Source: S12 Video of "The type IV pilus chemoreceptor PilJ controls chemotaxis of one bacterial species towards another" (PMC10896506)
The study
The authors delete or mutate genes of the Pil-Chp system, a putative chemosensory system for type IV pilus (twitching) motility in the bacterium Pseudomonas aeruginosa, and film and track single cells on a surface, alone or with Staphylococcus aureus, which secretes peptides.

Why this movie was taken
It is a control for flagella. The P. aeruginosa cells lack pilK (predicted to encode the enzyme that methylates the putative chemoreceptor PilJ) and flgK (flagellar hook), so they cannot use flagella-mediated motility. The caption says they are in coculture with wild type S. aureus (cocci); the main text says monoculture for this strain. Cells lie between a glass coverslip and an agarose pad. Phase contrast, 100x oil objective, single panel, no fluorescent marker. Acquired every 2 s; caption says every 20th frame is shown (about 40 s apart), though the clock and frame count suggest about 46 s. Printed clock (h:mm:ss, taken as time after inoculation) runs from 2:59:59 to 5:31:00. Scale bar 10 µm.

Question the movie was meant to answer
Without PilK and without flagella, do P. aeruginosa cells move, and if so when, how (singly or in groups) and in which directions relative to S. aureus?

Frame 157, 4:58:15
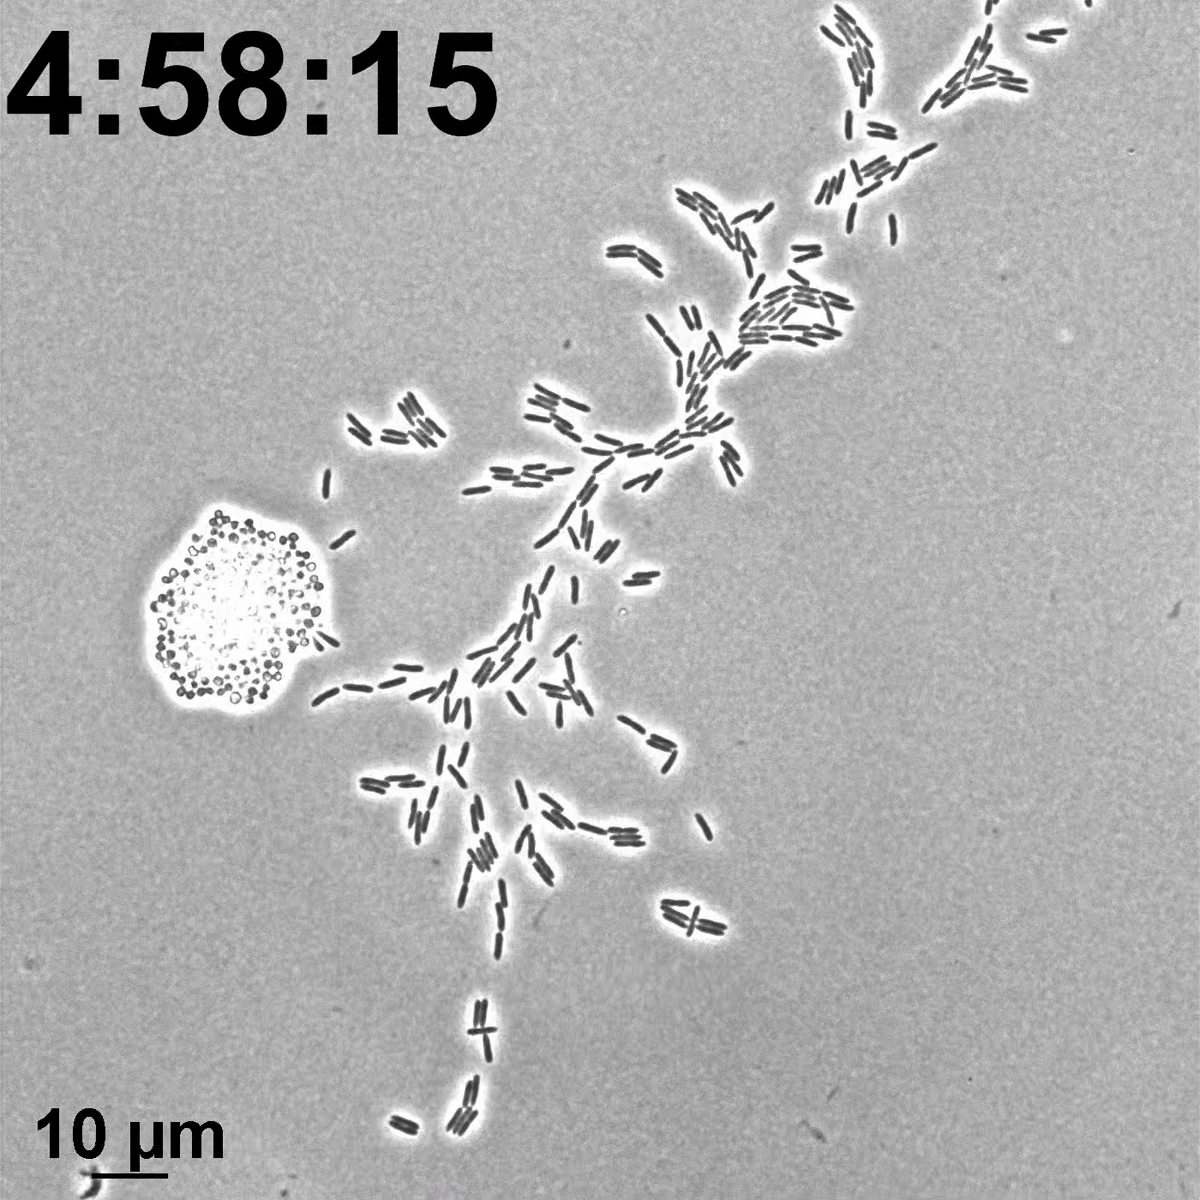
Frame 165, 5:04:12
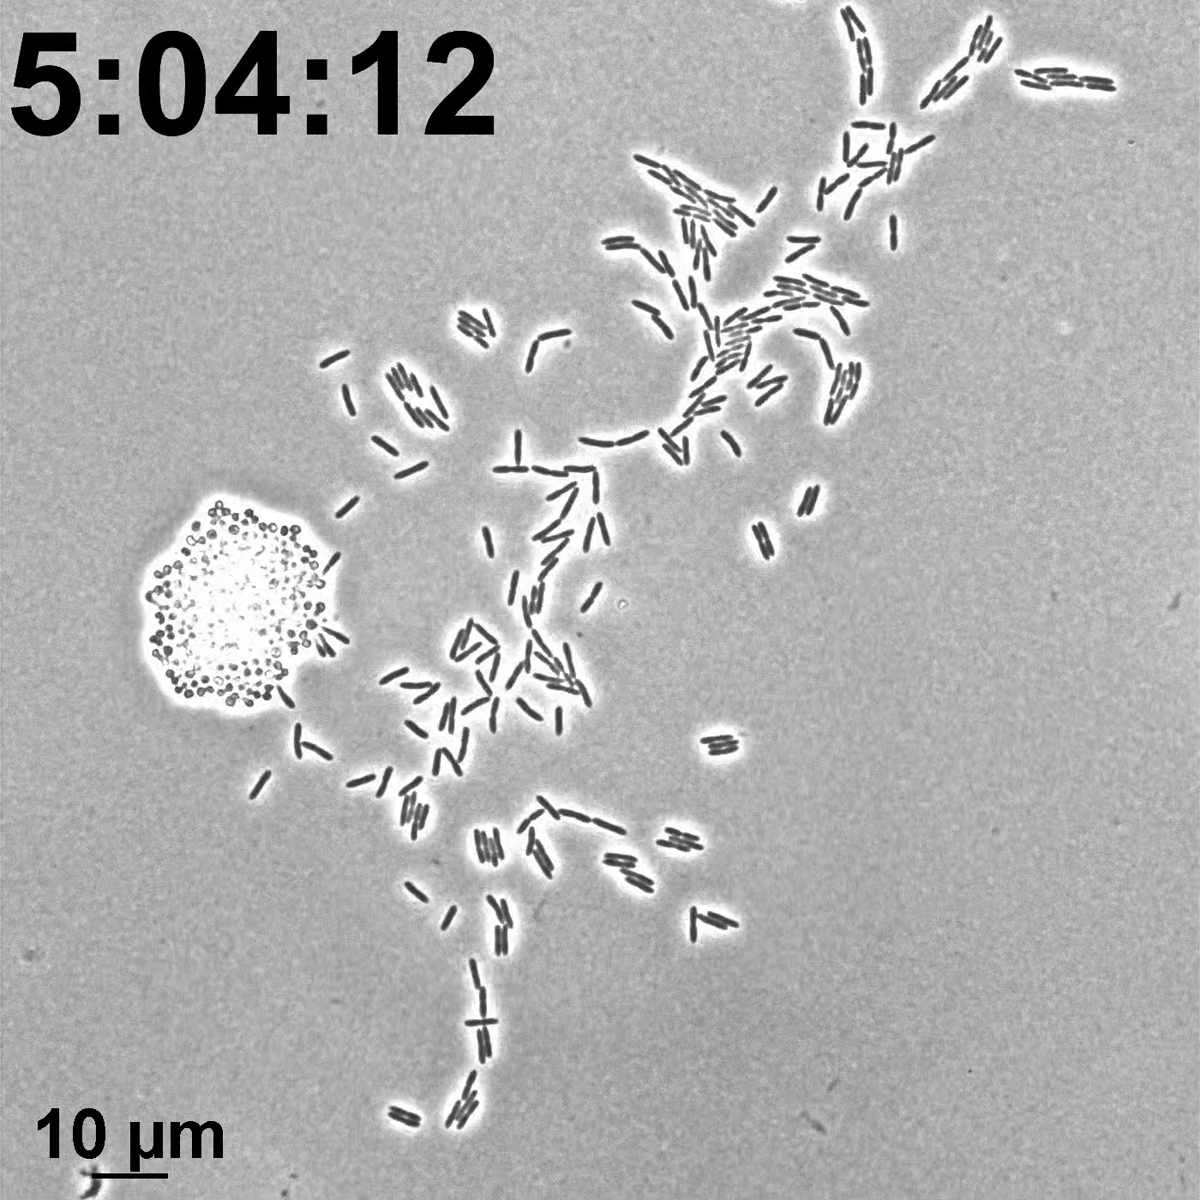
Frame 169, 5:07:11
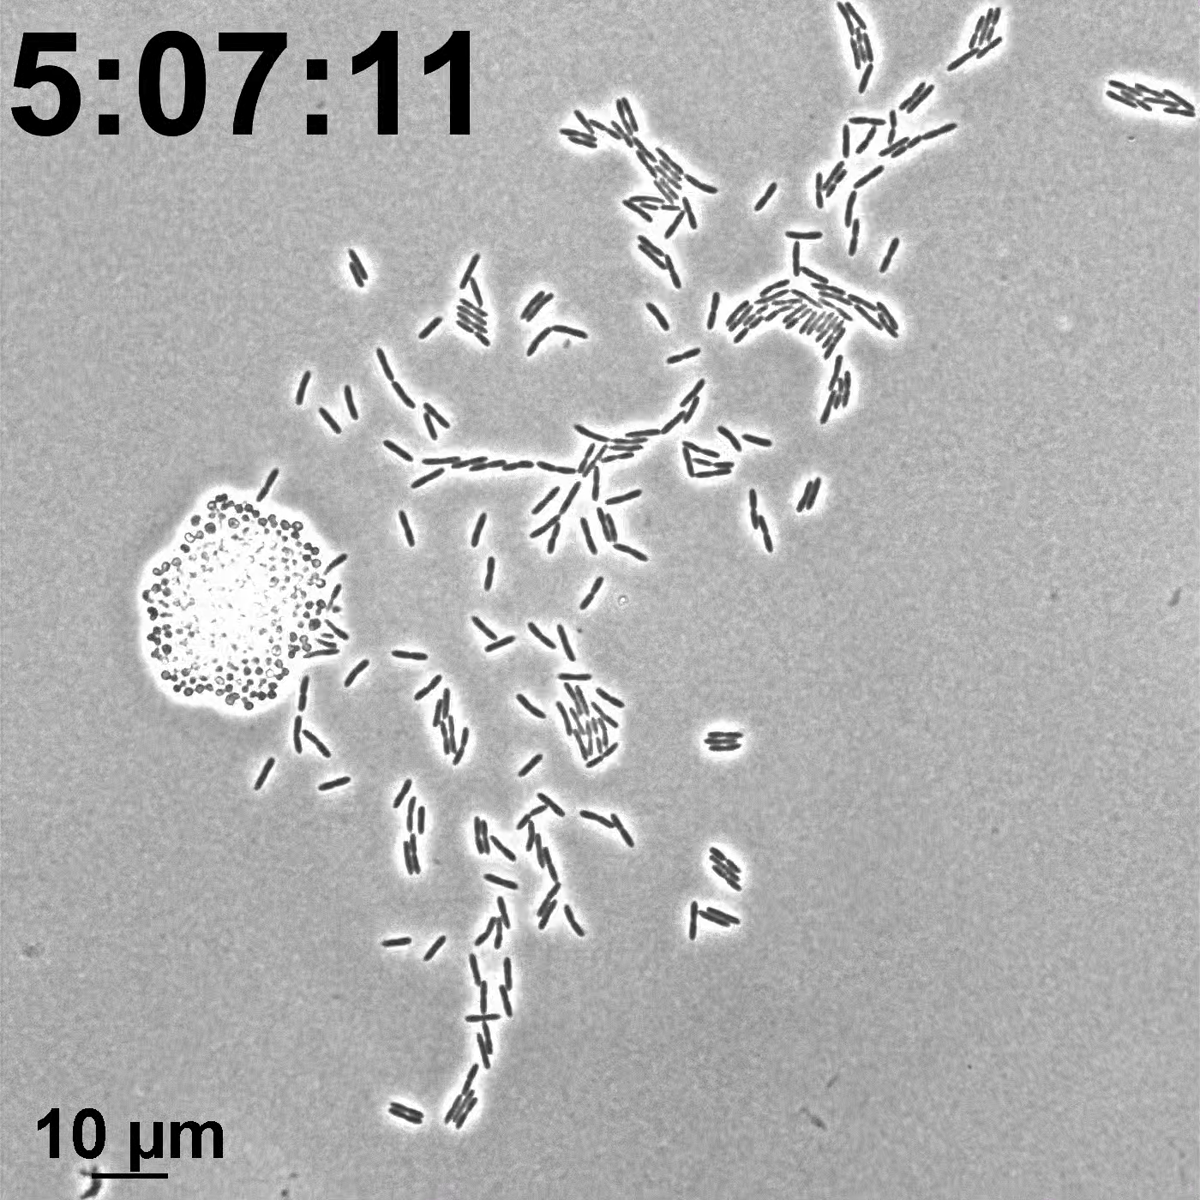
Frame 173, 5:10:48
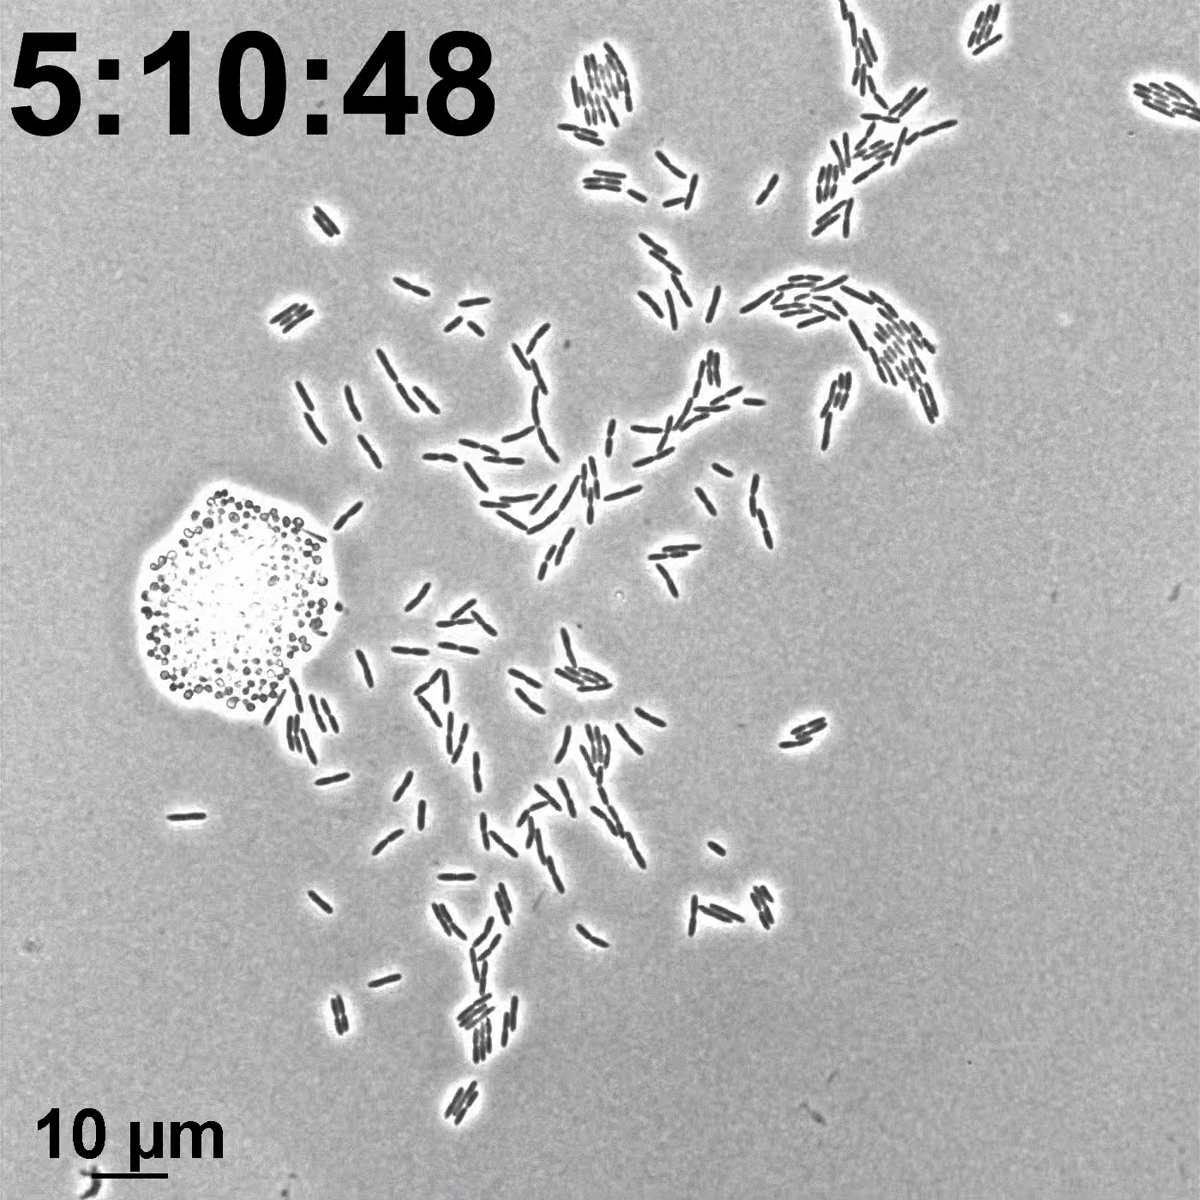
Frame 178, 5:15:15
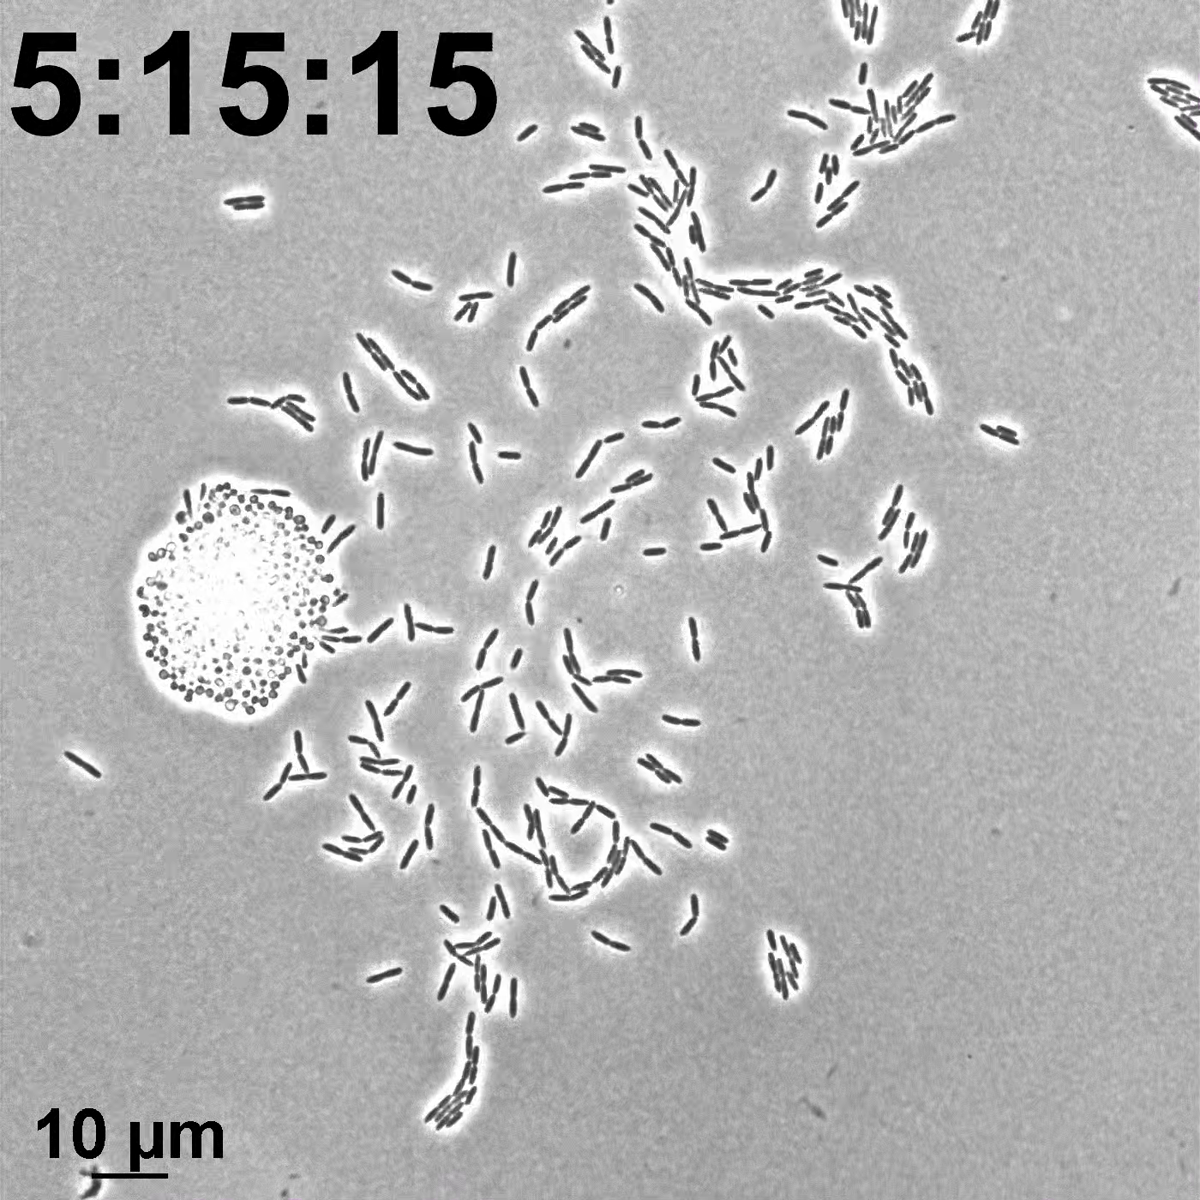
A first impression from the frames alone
Mode of movement may depend on position: outlying groups stay packed while cells nearer the cocci become singles. At 5:10-5:31 most rods between the former colony and S. aureus are singles, pairs or short files. A packed raft parked at the field edge on the side away from the cocci stays compact from about 5:12 to the end, and other packed groups persist at the far lower margin (tail raft, raft of about ten). If real, this is a gradient in group cohesion that a uniform timer does not explain. A signal from S. aureus, local cell density or founder lineage could each produce it. The far groups descend from the earliest escapees, so lineage and distance are confounded.

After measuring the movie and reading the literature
Bacterial groups loosen nearer a rival species' colony
Late in this one film, rod-shaped Pseudomonas cells close to the Staphylococcus colony are mostly loose while those farther away more often sit in packed groups, but the pattern is uneven and one film cannot say whether the neighbour causes it.

What could not be tested comes first. There is no monoculture of this double mutant, no field with the cocci elsewhere, and lineages were not tracked. Everything below about S12 rests on one colony.

The layout the first reader saw is there. At frames 185-196 groups of six or more hold 0-2% of cells within 20 um of the S. aureus edge and about a third beyond 35 um, while singles fall from about a half to a fifth. The trend survives correction for density and time (rho 0.279; spatial bootstrap 0.11-0.39) and does not hang on the parked edge raft. It is modest: taken frame by frame, 3 of 7 frames reach p below 0.05 (provisional mask), and it drops to 0.136 without the upper right and tail area. The edge raft is real and stays packed. The lower tail raft does not persist.

Single rods also differ in motion: 0.54 of 426 records within 20 um vacate their place between frames, against 0.20 of 200 beyond 70 um. So what looks like cohesion may partly be lack of movement.

Cause is untested. Packing is uneven around the cocci: at 50-70 um, 3 of 6 sectors are packed, upper right and below, and 3 are not. The upper-right population can be followed by eye from one fragment at frame 78 whose pieces park and multiply. In S10 one raft parks and grows while singles lie and move nearby. Parked fragments, with moving cells sorted toward the cocci, is my preferred reading at about 50%; a packed lower-right sector at 35-50 um (0.71) does not fit it.

For S. aureus as cause: S8 and S10 also show larger groups farther away, with parent-colony position as a confounder, S4 looks alike by eye, and late in S8 singles move most within 10 um. Against: earlier in S8 there is no such excess, S10 is slight or uneven, S8 sends a packed raft toward the cocci, and monoculture delta-pilK forms single outliers anyway. S2 could not test it.

The passages and figures I opened in the source paper do not relate grouping to distance; S5 Fig was not opened. Wild-type cells leaving rafts near S. aureus is known (PMC6910820). What is left is a measured case in one colony of a mutant said to ignore where S. aureus lies.

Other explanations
1) S. aureus products loosen groups and raise single-cell motion nearby (about 30%). For: of a coarse grid of pseudo-sources, those beside S. aureus give the highest size correlation (0.27); in S8 frames 181-211, 0.52 of 120 single-rod records within 10 um move, against 0.15-0.22 farther off; PMC6910820 reports it for wild type. Against: unevenness by direction; S8 frames 150-180 show no such excess (0.22, 0.22, 0.32 at 10-20, 20-35, 35-50 um); in S10 the excess is slight or uneven (0.24 then 0.05-0.07; later 0.20, 0.14, 0.18, 0.10, 0.06, 0.17); the group nearest the cocci in S8 at frames 140-160 is a packed raft; S6 forms single outliers with no S. aureus, though only 3% of them move per frame in frames 236-270.
2) Chance layout of one colony (about 12%): few independent groups, and 4 of 7 single frames are not significant.
3) Local density (about 5%): correcting for it does not reduce rho, though the densest stratum shows no clear trend.
4) Uniform timer alone (about 2%): single share rises over time in most bands, but differences in place are simultaneous.
5) Segmentation, focus or drift (about 1%): the difference is visible by eye.

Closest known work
PMC6910820 (opened, passages) is nearest: wild-type P. aeruginosa rafts approach S. aureus, individual cells leave the raft and move faster; delta-flgK keeps the single-cell behaviour. Same: packed away from the cocci, single near them, no flagella needed. Left as new: the same layout, measured by distance, in 1 colony of a mutant lacking PilK. PMC10896506 (source, opened): compares groups and singles between strains, not positions. PMC7330051 (opened): simulated twitching rods cluster above a critical coverage; density does not account for the gradient here. PMC6615863 (abstract only): high and low c-di-GMP subpopulations, a lead for parked and moving lineages, not tested. PMC12632253 (abstract only): Pil-Chp review.

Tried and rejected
Edge raft as sole driver: removing it leaves rho 0.270. Density as cause: no attenuation. Distance from the former colony as a better predictor: 0.05 (provisional mask). Persistence of the tail raft: it breaks up by frame 197. Packed outer rim as a general rule: in S6 cells 35-50 um from the centre are 40-56% single and at most 2% in big groups. A simple radial gradient: 3 of 6 sectors at 50-70 um are not packed. First S. aureus mask: discarded.

